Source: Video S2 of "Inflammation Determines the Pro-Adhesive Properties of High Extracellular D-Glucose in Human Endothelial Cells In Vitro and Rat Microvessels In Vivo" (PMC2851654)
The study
The authors examine how high extracellular D-glucose and the pro-inflammatory cytokine IL-1β, alone or combined, affect adhesion molecules on human endothelial cells and leukocyte-endothelium interactions, in culture and in rat mesenteric venules.

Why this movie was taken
It is one of four flow chamber movies (5.5 or 22 mmol/L D-glucose, each with or without IL-1β 5 ng/mL). Here a confluent monolayer of human umbilical vein endothelial cells (HUVEC) on a glass coverslip was kept for 18 h in 22 mmol/L D-glucose without IL-1β. HL60 leukocytes (1.5×10^6 cells/mL) were then drawn across it in a parallel plate flow chamber at 37°C for 2 min, at 0.26 mL/min (shear stress 0.5 dynes/cm2). Single panel, phase contrast, inverted microscope, x200; no fluorescent markers. The methods say fields were recorded for 10 s each, at least 5 per monolayer; whether this file is one field or several, and its frame interval, are not stated. No clock or scale bar; the printed banners are video codec text.

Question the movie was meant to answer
How do flowing HL60 leukocytes interact with a HUVEC monolayer exposed to 22 mmol/L D-glucose alone?

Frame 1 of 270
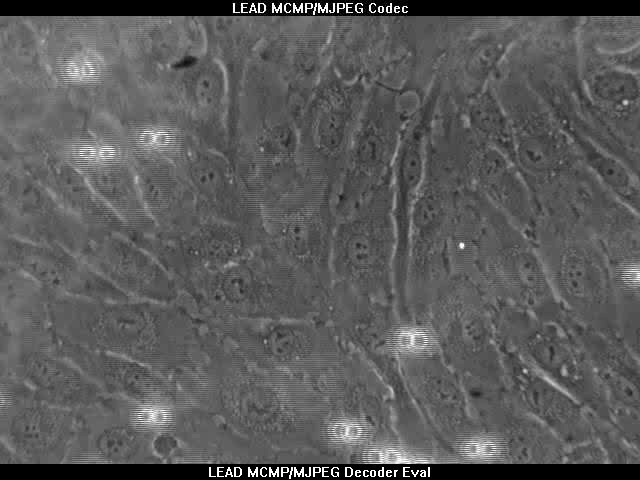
The system is a model of a vessel wall under slow, venule-like flow: a HUVEC monolayer forms the floor of the chamber, and HL60 leukocytes are drawn across it. In other work, inflamed endothelium displays E-selectin, which catches ligands such as PSGL-1 on leukocytes and makes them roll, and then VCAM-1 and ICAM-1, which leukocyte integrins grip for firm arrest. Resting HUVEC carry little E-selectin or VCAM-1, so leukocytes normally pass by. The experiment asks whether 18 h of high glucose, without IL-1β, is enough to make the endothelium sticky.

The monolayer looks intact, with flat, closely apposed cells showing nuclei with dark nucleoli, granular perinuclear cytoplasm and refractile borders; there are no obvious gaps or widespread rounding. About ten HL60 cells are over it, bright because they are round and thick. Each complete one appears doubled by roughly a cell width, as expected if it moved between the two interlaced video fields, while the endothelium is not doubled. These cells are therefore probably travelling freely near the surface, too fast for rolling. Two dimmer round bodies are undoubled and may be stationary, but could be attached leukocytes or rounded endothelial cells or remnants. Later frames must test capture; adhesion molecules themselves are invisible here.

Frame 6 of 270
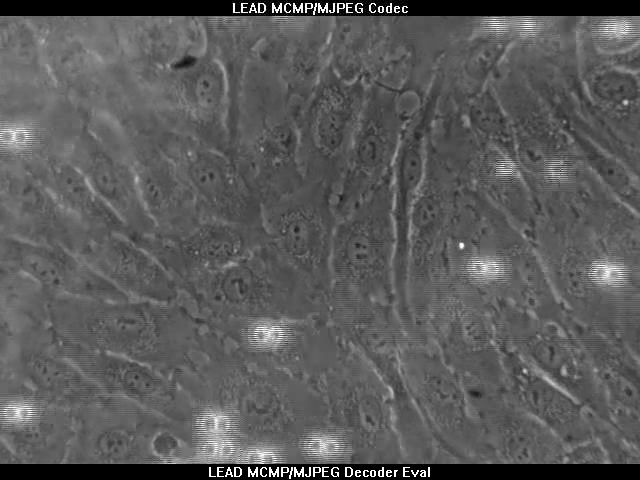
The HL60 cells are being carried by the flow, and the endothelium is not catching them. Every cell I can follow moves the same way across the monolayer, and the sharper ones advance in near-equal steps of roughly one and a half cell diameters per frame, with no visible pause or slowing over endothelial bodies or borders. The spacing of their doubled images is about half the frame-to-frame step, which confirms that the doubling records motion. A selectin-tethered roller would normally be much slower and jerky.

A few dimmer, defocused cells entering upstream travel two to four times faster; they are probably higher above the wall, where laminar flow is quicker. The sharper cells therefore probably skim close to the HUVEC and still fail to tether, consistent with little functional E-selectin, though other causes are possible.

The monolayer and both round bodies stay put, so those bodies are attached, but their identity is unresolved. Five frame intervals are too few to exclude rare capture.

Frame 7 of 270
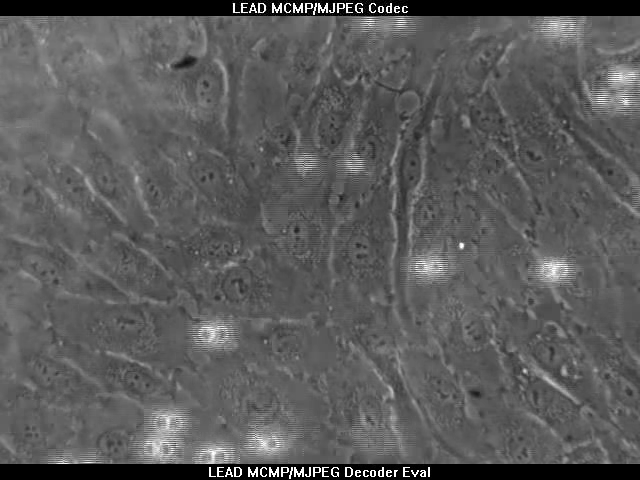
The HL60 cells keep drifting over the HUVEC without tethering. The well-resolved ones downstream and those near the monolayer's centre again advance by almost the same step, and the two that had reached the downstream edge have left. One cell now overlies the attached round body near that edge, still doubled and having taken a full step, so contact there, if any, has not stopped it. The dimmer, defocused cell upstream moved about 3.5 times farther, consistent with faster flow above the wall.

Every cell took about twice its earlier step while its doubling stayed the same, so one recorded frame is probably missing here and no cell really sped up. Assuming standard video timing and HL60 about 12 µm wide, the near-wall cells travel at very roughly 400–600 µm/s. That fits free near-wall transport at 0.5 dynes/cm2, and is much faster than typical selectin rolling. The endothelium itself is unchanged.

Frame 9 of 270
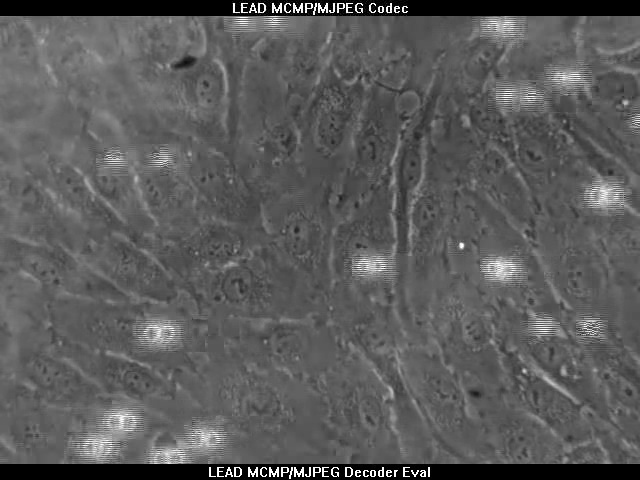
The HL60 cells continue to pass over the high-glucose HUVEC without being captured. The sharper cells keep steady speeds through both halves of the interval, and the one that overlay the attached body near the downstream edge has moved on at full pace, leaving the body in place. That passing contact, if any, formed no lasting bond.

Two overlapping HL60 cells upstream have separated, the more widely doubled one travelling nearly twice as far. This fits different heights in the shear flow rather than one cell tethering. Smaller speed differences among the downstream cells probably have the same cause, since each advances evenly without stop-and-go.

The doubling again equals about half a frame step, so these frames look consecutive, and the near-wall cells still travel at very roughly 400–600 µm/s.

The monolayer is unchanged. Functional E-selectin is probably scarce, but so brief a sample cannot rule out rare capture.

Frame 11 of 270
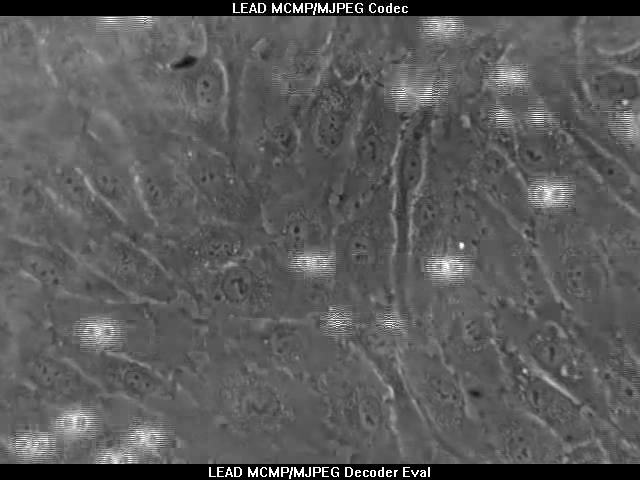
The HL60 cells remain in free transport over the high-glucose HUVEC, and the slowest of them give the strictest test of tethering. In the downstream cluster one cell covers only about four-fifths of its neighbour's distance, but its two successive steps are equal, with none of the stop-and-go expected from repeatedly forming and breaking selectin bonds. At very roughly 350–450 µm/s, it moves at least as fast as an unattached cell skimming the wall should at this shear stress, so its position closer to the endothelium explains its lag better than adhesion does.

The fastest defocused cell travels about four times farther, also evenly, as expected higher in the flow. Another HL60 cell now overlies the attached round body upstream of the monolayer's centre. It arrived without slowing, but it is hazy and moves well above near-wall speed, so it is probably passing overhead and tests that body only weakly.

The HUVEC show no visible change or newly attached cells. This again suggests little functional E-selectin, without measuring it.

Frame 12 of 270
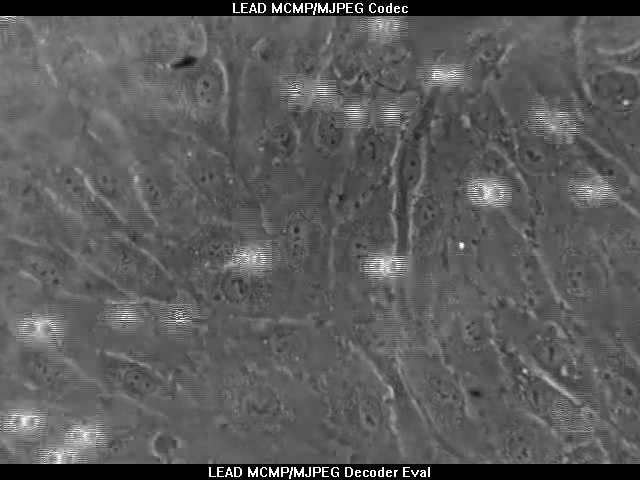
The HL60 cells still form no lasting bonds with the high-glucose HUVEC, even where they cross an attached body. The cell passing over the round body near the downstream edge moved about three diameters on, level with its free neighbours, and the faster one over the other round body has also left at unchanged speed; both bodies stayed in place. The sharper cells across the central monolayer, including those upstream of centre, advanced by almost the same step, so none was held where it lay in the last frame.

Three defocused, widely doubled cells travelled about 1.7, 2.4 and 3.5 times as far, and their doublings widen in proportion. That graded spread fits different heights in the shear flow better than some cells being held by selectin.

Doubling is again about a quarter of the step for every cell, so another recorded frame is probably missing and the cells did not accelerate; near-wall speed is still very roughly 400–600 µm/s, free transport. The HUVEC look unchanged, but rare capture remains possible.

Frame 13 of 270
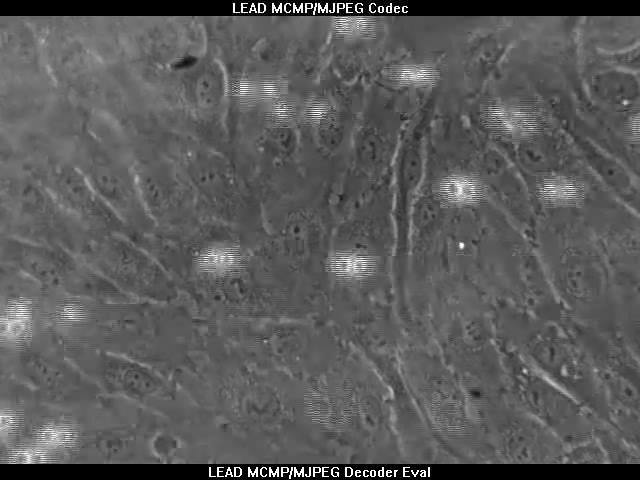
The HL60 cells are still carried by the flow and form no visible bonds with the high-glucose HUVEC. The near-wall cells advanced about one and a half diameters, half their previous step, but this is not braking by selectin. Their doubling is unchanged and again equals about half the step, so these two frames are probably consecutive, and speed stays the same as before. All these cells also shortened their steps together, whereas tethering would slow individuals unevenly.

The most defocused cell, barely visible over the endothelium far from the others, appears to have travelled about eight or nine times as far, with proportionally wide doubling. It is probably some tens of micrometres above the wall, in faster laminar flow and unable to touch the endothelium. Only the near-wall cells therefore test endothelial adhesiveness.

The HUVEC and the attached body near the downstream edge are unchanged, and no leukocyte has joined them. Functional E-selectin still seems scarce, although this remains a very short sample.

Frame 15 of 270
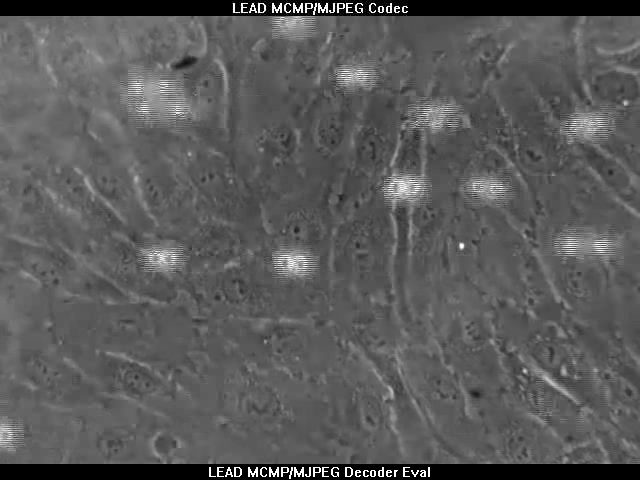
The HL60 cells still stream over the high-glucose HUVEC without tethering, and even cell borders do not hold them. One sharp cell passed onto the long, paired refractile borders near the monolayer's centre, taking two steps of about one and a half diameters each and keeping pace with free near-wall cells elsewhere. Junctions, often raised and rich in adhesion proteins such as PECAM-1, therefore show no visible capture here; without selectin tethering, leukocytes rarely linger long enough to engage proteins used later in transmigration.

Downstream, a faster HL60 cell has drawn level with a slower one, so they now overlap. Both are hazy and faster than near-wall cells, and each kept its own speed, suggesting different heights in the shear flow and no visible leukocyte-to-leukocyte bond.

The faintest, defocused cell again moved about eight times as far as near-wall cells, then left the field, supporting its high position in the stream. The monolayer and the attached body near the downstream edge are unchanged.

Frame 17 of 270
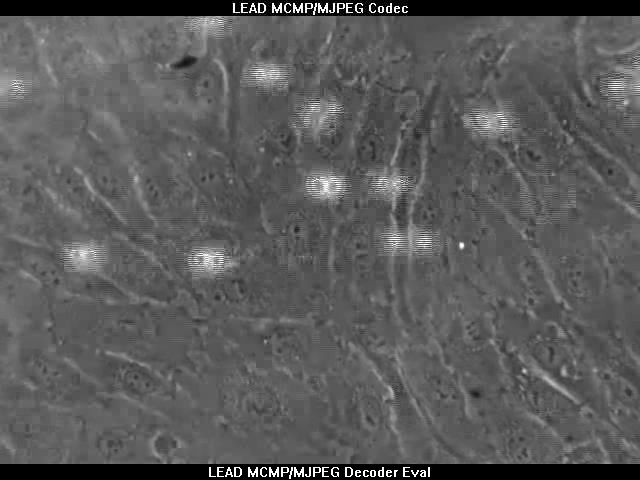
The endothelial borders again fail to hold HL60 cells, this time over a complete crossing. The sharp cell that lay on the paired refractile borders near the monolayer's centre has crossed and left them, covering about the same distance as a near-wall cell farther downstream over flat endothelium. Two more cells now overlie those borders, one from just behind it and a defocused one moving about twice as fast, neither visibly slowed.

All trackable near-wall cells roughly doubled their step in the second half of this interval while their doubling stayed similar. That is probably a dropped video frame, not release from bonds, which would free cells individually.

Of the two overlapping downstream cells, one remains at the field's edge and the other has probably flowed out, supporting separate travel without leukocyte-to-leukocyte adhesion.

New HL60 cells keep arriving, and none has stayed on the unchanged monolayer. Functional E-selectin looks scarce, though molecule levels cannot be read here.

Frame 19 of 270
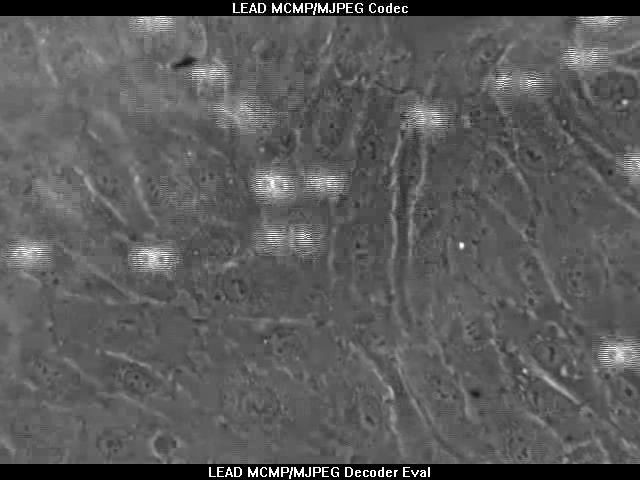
The high-glucose HUVEC borders have now let two more HL60 cells cross. The sharper of the two that overlay the paired refractile borders near the monolayer's centre has left them, and the defocused one has moved well past at nearly twice its speed. Both took roughly even steps before and after leaving the junctions, so there was no sign of a bond stretching and breaking. The sharper one is gaining on the cell ahead, which is among the slowest here; that leader's steps are also equal, so it probably lies closer to the wall rather than being tethered.

Near-wall cells have returned together to about one and a half diameters per step, which supports reading the previous jump as a timing gap rather than release from adhesion.

Another HL60 cell has reached the upper end of the same borders, and new ones are entering upstream; whether any pauses remains to be seen. The endothelium is unchanged and has gained no arrested leukocytes.

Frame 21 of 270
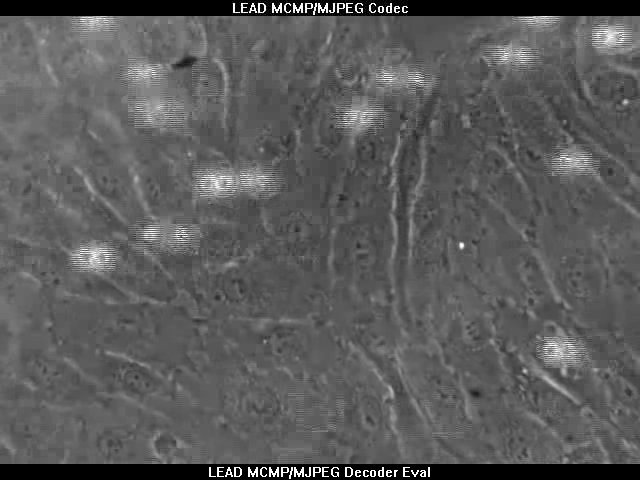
The HL60 cells still move freely over the high-glucose HUVEC, and the upper end of the long paired borders has now released its cell as well. The leukocyte that lay there has moved about two diameters beyond it in two roughly similar steps, with no hold-and-release pattern.

Near the centre, the follower is still closing on the slow leader, but both take nearly even steps and the leader does not brake. Different heights in the shear flow still explain this better than tethering. A more widely doubled HL60 cell moves about twice as far as its near-wall neighbours and is now reaching the paired borders.

New HL60 cells enter upstream, and the monolayer looks unchanged with none arrested. That again fits scarce functional E-selectin, but also an HL60–HUVEC contact that is too infrequent to show rare capture in this short stretch.

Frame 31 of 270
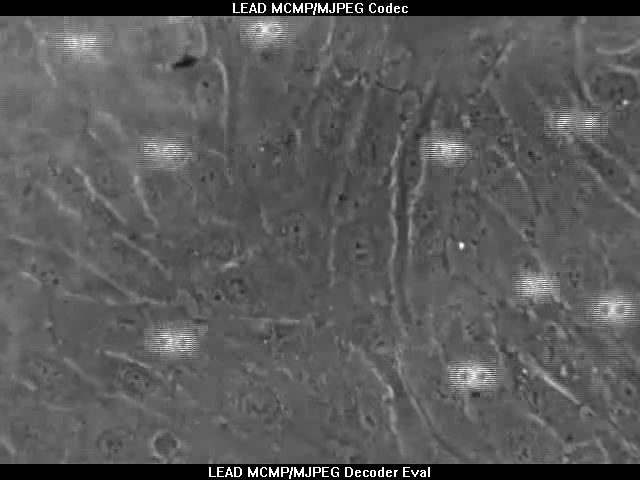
The HL60 cells have now largely turned over above the high-glucose HUVEC, and the endothelium has kept none. Of the leukocytes present at the last note, most have flowed out; four from upstream can still be followed, now far downstream. Two of these, on separate paths, crossed the long central borders or their continuation. Each covered about 60% of the field with nearly matching steps, so neither border produced a delay. Longer steps were shared by all cells, pointing to recording timing rather than bond release.

The follower never overtook its leader. It closed to about two diameters, then lost roughly a quarter of its speed and fell back, while the leader quickened slightly and left first. Flow around two close cells, or a small drop of the follower toward the wall, probably explains this; a fleeting drag on the endothelium is possible, but it was never stopped.

A newly arrived upstream cell travels steadily at only about four-fifths of the usual near-wall speed. It is probably closer to the wall, though weak drag from brief contacts cannot be excluded. Fewer cells now overlie the unchanged monolayer, probably reflecting uneven arrival. The longer tracks strengthen the case against rolling or arrest.

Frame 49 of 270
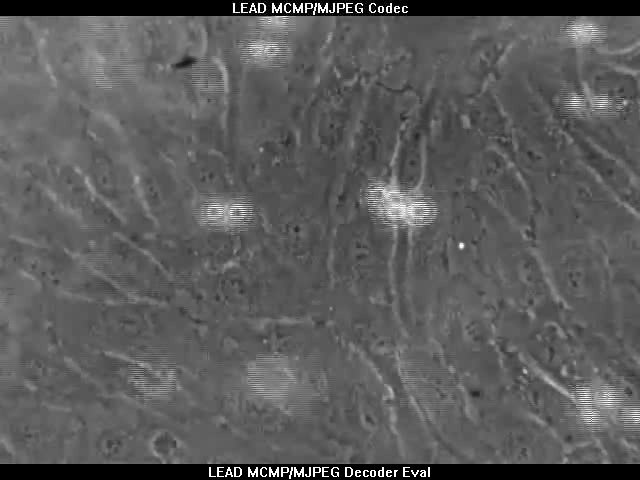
The high-glucose HUVEC have kept none of the HL60 cells seen at the last note: all have been carried out of the field, and a new group is crossing.

The clearest test was a slow leukocyte followed by a faster neighbour on a nearly adjacent path. The slow one ran at about four-fifths of the follower's speed, and that ratio did not change as it crossed the paired central borders. Drag from junctional bonds should have slowed it there. A lane closer to the wall remains the better explanation.

Once alongside, the two nearly matched speeds before leaving. This could reflect flow coupling between close cells, or brief leukocyte-to-leukocyte contact, but not endothelial capture.

A similar pair now overlaps on those borders, the follower gaining, and neither has yet shown a pause. Shared changes in step still look like recording timing. The monolayer and its attached body are unchanged, again consistent with little functional E-selectin.

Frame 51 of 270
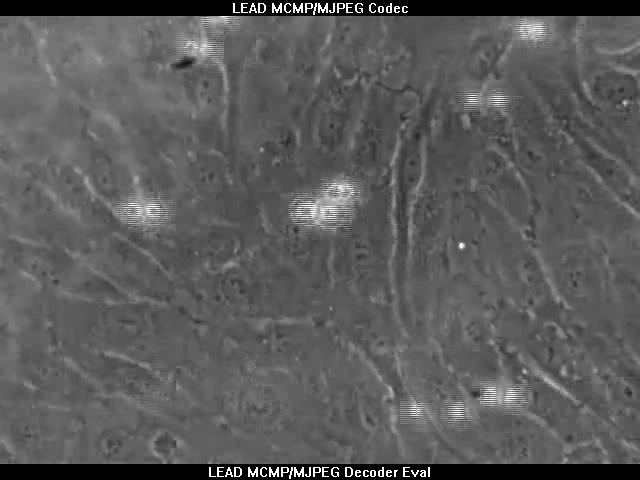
The overlapping HL60 pair has left the paired central borders, with neither the high-glucose HUVEC nor the neighbouring leukocyte holding it back. The faster follower drew level with the leader and then passed it, taking two almost equal steps at the same pace as a free cell farther downstream. Contact between the two, if any, therefore made no lasting bond. Lower in the field a widely doubled cell likewise overtook a sharper one.

The overtaken leader moves at only about 60–65% of the follower's speed, but that is the ordinary near-wall pace, and it shows no sustained slowing at the borders. The follower and the free cell downstream run at about one and a half times that pace, so they are probably a little higher in the shear flow. Another leukocyte far upstream, away from those borders, is the slower one, at nearly nine-tenths of the usual pace. It is probably very close to the wall; fleeting bonds cannot be excluded.

The endothelium is unchanged, with no new arrest.

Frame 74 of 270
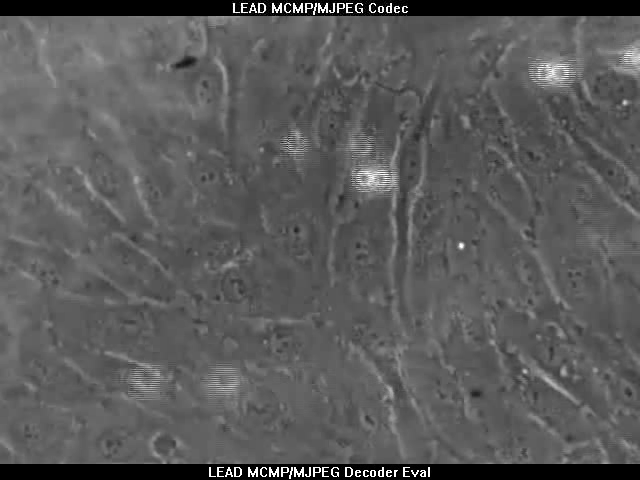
The high-glucose HUVEC still hold none of the HL60 cells, including two slow ones now followed to the downstream edge. The overtaken leader kept the ordinary near-wall pace after leaving the paired borders, with no stop or release. The slow leukocyte from far upstream crossed more than half of the field at nearly constant speed, then quickened by about a quarter before leaving. A small rise away from the wall would explain that, and release from weak drag cannot be excluded, but it never paused. Repeated bonding to unevenly distributed selectins should give more erratic travel, so a lane very close to the wall remains the better explanation, although pauses shorter than the sampling would be missed.

New near-wall cells have also crossed the central borders or their lower continuation, one now just clearing them.

The monolayer is unchanged. Fewer leukocytes overlie it, probably from uneven delivery, and several are defocused, fast cells too high to test adhesion.

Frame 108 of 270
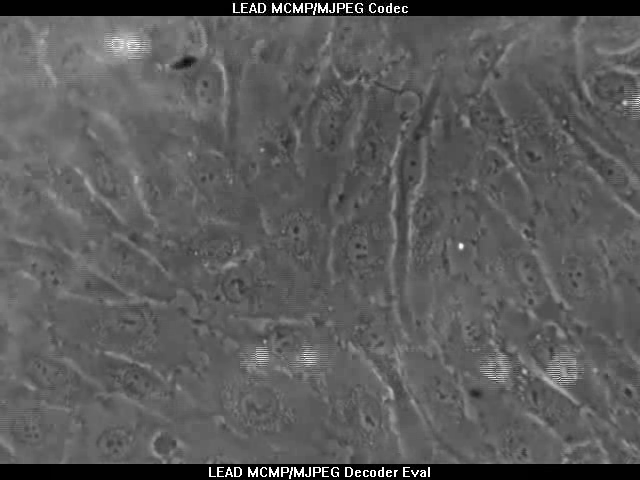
The high-glucose HUVEC have again released every HL60 cell, and the monolayer is now sparsely occupied, which makes the lack of capture clearer. For a moment midway through this interval no leukocyte at all lay over the field, so an arrested cell would have stood out, yet none remained.

The cell that was clearing the paired central borders left at the same pace as one passing their upper end. The latter, a slightly slower follower and a later arrival ran along nearly the same path, and none was held. The later arrival covered most of the field at about the same speed in both halves, with no sign of rolling.

Two widely doubled, defocused cells now in the lower field move roughly three to four times faster, so they are probably too high to test adhesion.

The endothelium and its attached round bodies are unchanged. Little functional E-selectin remains the likely explanation, but sparse delivery also means fewer chances to see rare capture.

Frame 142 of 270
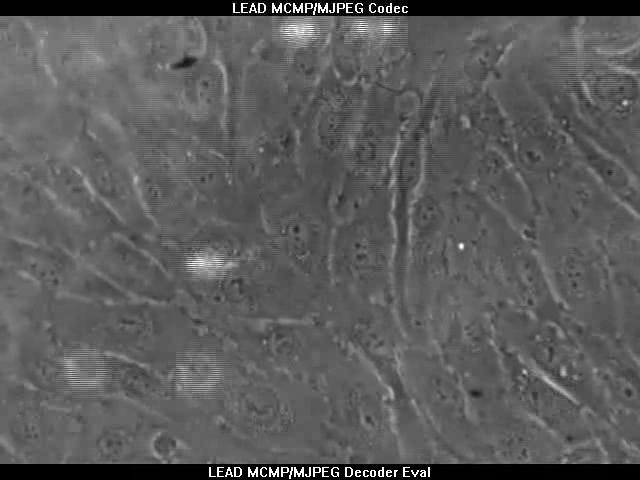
A fresh wave of HL60 cells crossed the high-glucose HUVEC, giving capture more chances than the sparse stretch before, yet the endothelium kept none. At least six sharp leukocytes passed the long paired borders or their lower continuation, and those followed beyond them moved on without being held.

The slowest crossed that lower continuation and approached the round body near the exit. It ran at roughly four-fifths of its neighbours' speed until it was past the continuation, then picked up to about nine-tenths, without the stop-and-go of selectin bonds. The latest to cross the central borders likewise quickened by about a fifth from the approach onward. Neighbours held their speed, so this is real motion: probably a slight rise away from the wall over uneven endothelium. Release from weak drag is possible, but neither cell was caught.

The widely doubled, defocused signal now in the lower field is too high in the flow to test adhesion. The monolayer is unchanged. More passages without arrest strengthen the case for little functional E-selectin, though brief tethers could fall between samples.

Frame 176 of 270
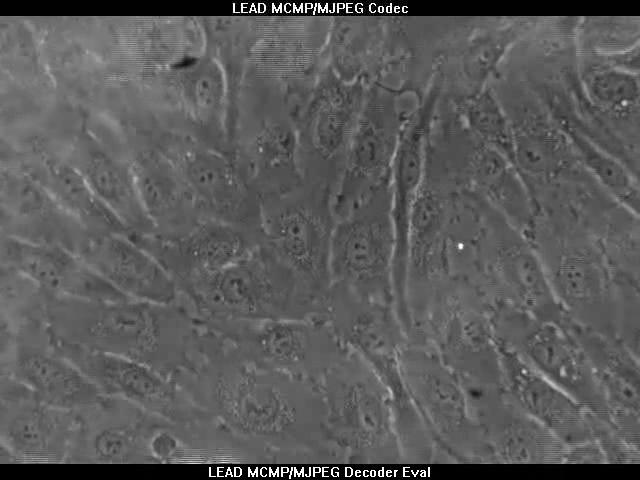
The high-glucose HUVEC are now free of sharply visible HL60 cells, so none of the leukocytes delivered so far has stayed in this field in firm arrest, unless the long-present attached bodies are leukocytes that predate the movie. The last two clear cells to cross are informative: both passed the paired central borders and reached the exit edge, one at about three-quarters of the other's speed. Both ran somewhat faster than usual near-wall cells, and each averaged nearly the same speed before and after midfield, so neither was caught and released in any lasting way. Different lanes in the shear flow still explain the gap best.

A much smaller, dim particle, perhaps a cell fragment or debris, then drifted across steadily at only about two-thirds of near-wall HL60 speed. Steady slow travel by something so small fits the idea that size and height above the wall set speed without adhesion. The other later signals are faint and defocused, from leukocytes too high to touch the endothelium, so the recent stretch barely tests adhesion.

The HUVEC remain flat and confluent. Their perinuclear granules look crisper, probably because video compression recovers once bright cells have passed, not because the endothelium is activated. Little functional E-selectin remains the likely reading.

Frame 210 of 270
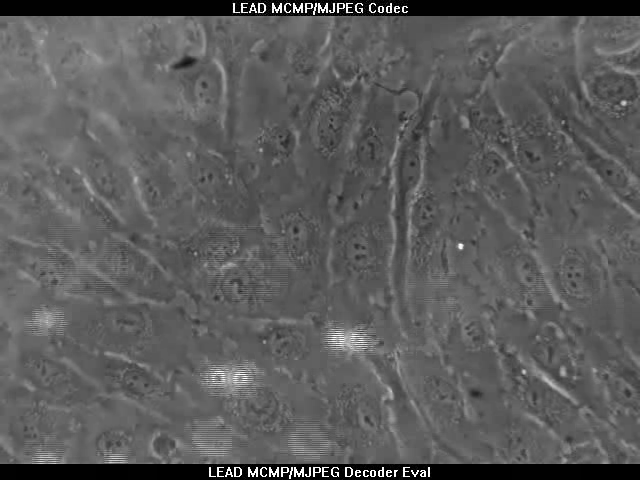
The flow delivers HL60 cells close to the high-glucose HUVEC again, and the endothelium still holds none. The first sharp leukocyte crossed the whole field, including the lower continuation of the central borders, at nearly constant ordinary near-wall speed, so junctional bonds did not slow it there.

A hazier leukocyte followed at about 70% of that speed, the slowest HL60 cell seen so far, and crossed the lower end of the paired borders without changing pace. A slower lane nearer the wall would explain it, but its soft focus makes its height uncertain, so weak drag is not fully excluded. Two later cells have just cleared those borders or their continuation, at almost twice its speed and with wider doubling, so they are probably a little higher in the shear flow. The faint signals beside the round body near the exit are too defocused to test adhesion.

The confluent monolayer is unchanged. These renewed passages without arrest or clear rolling again fit little functional E-selectin.

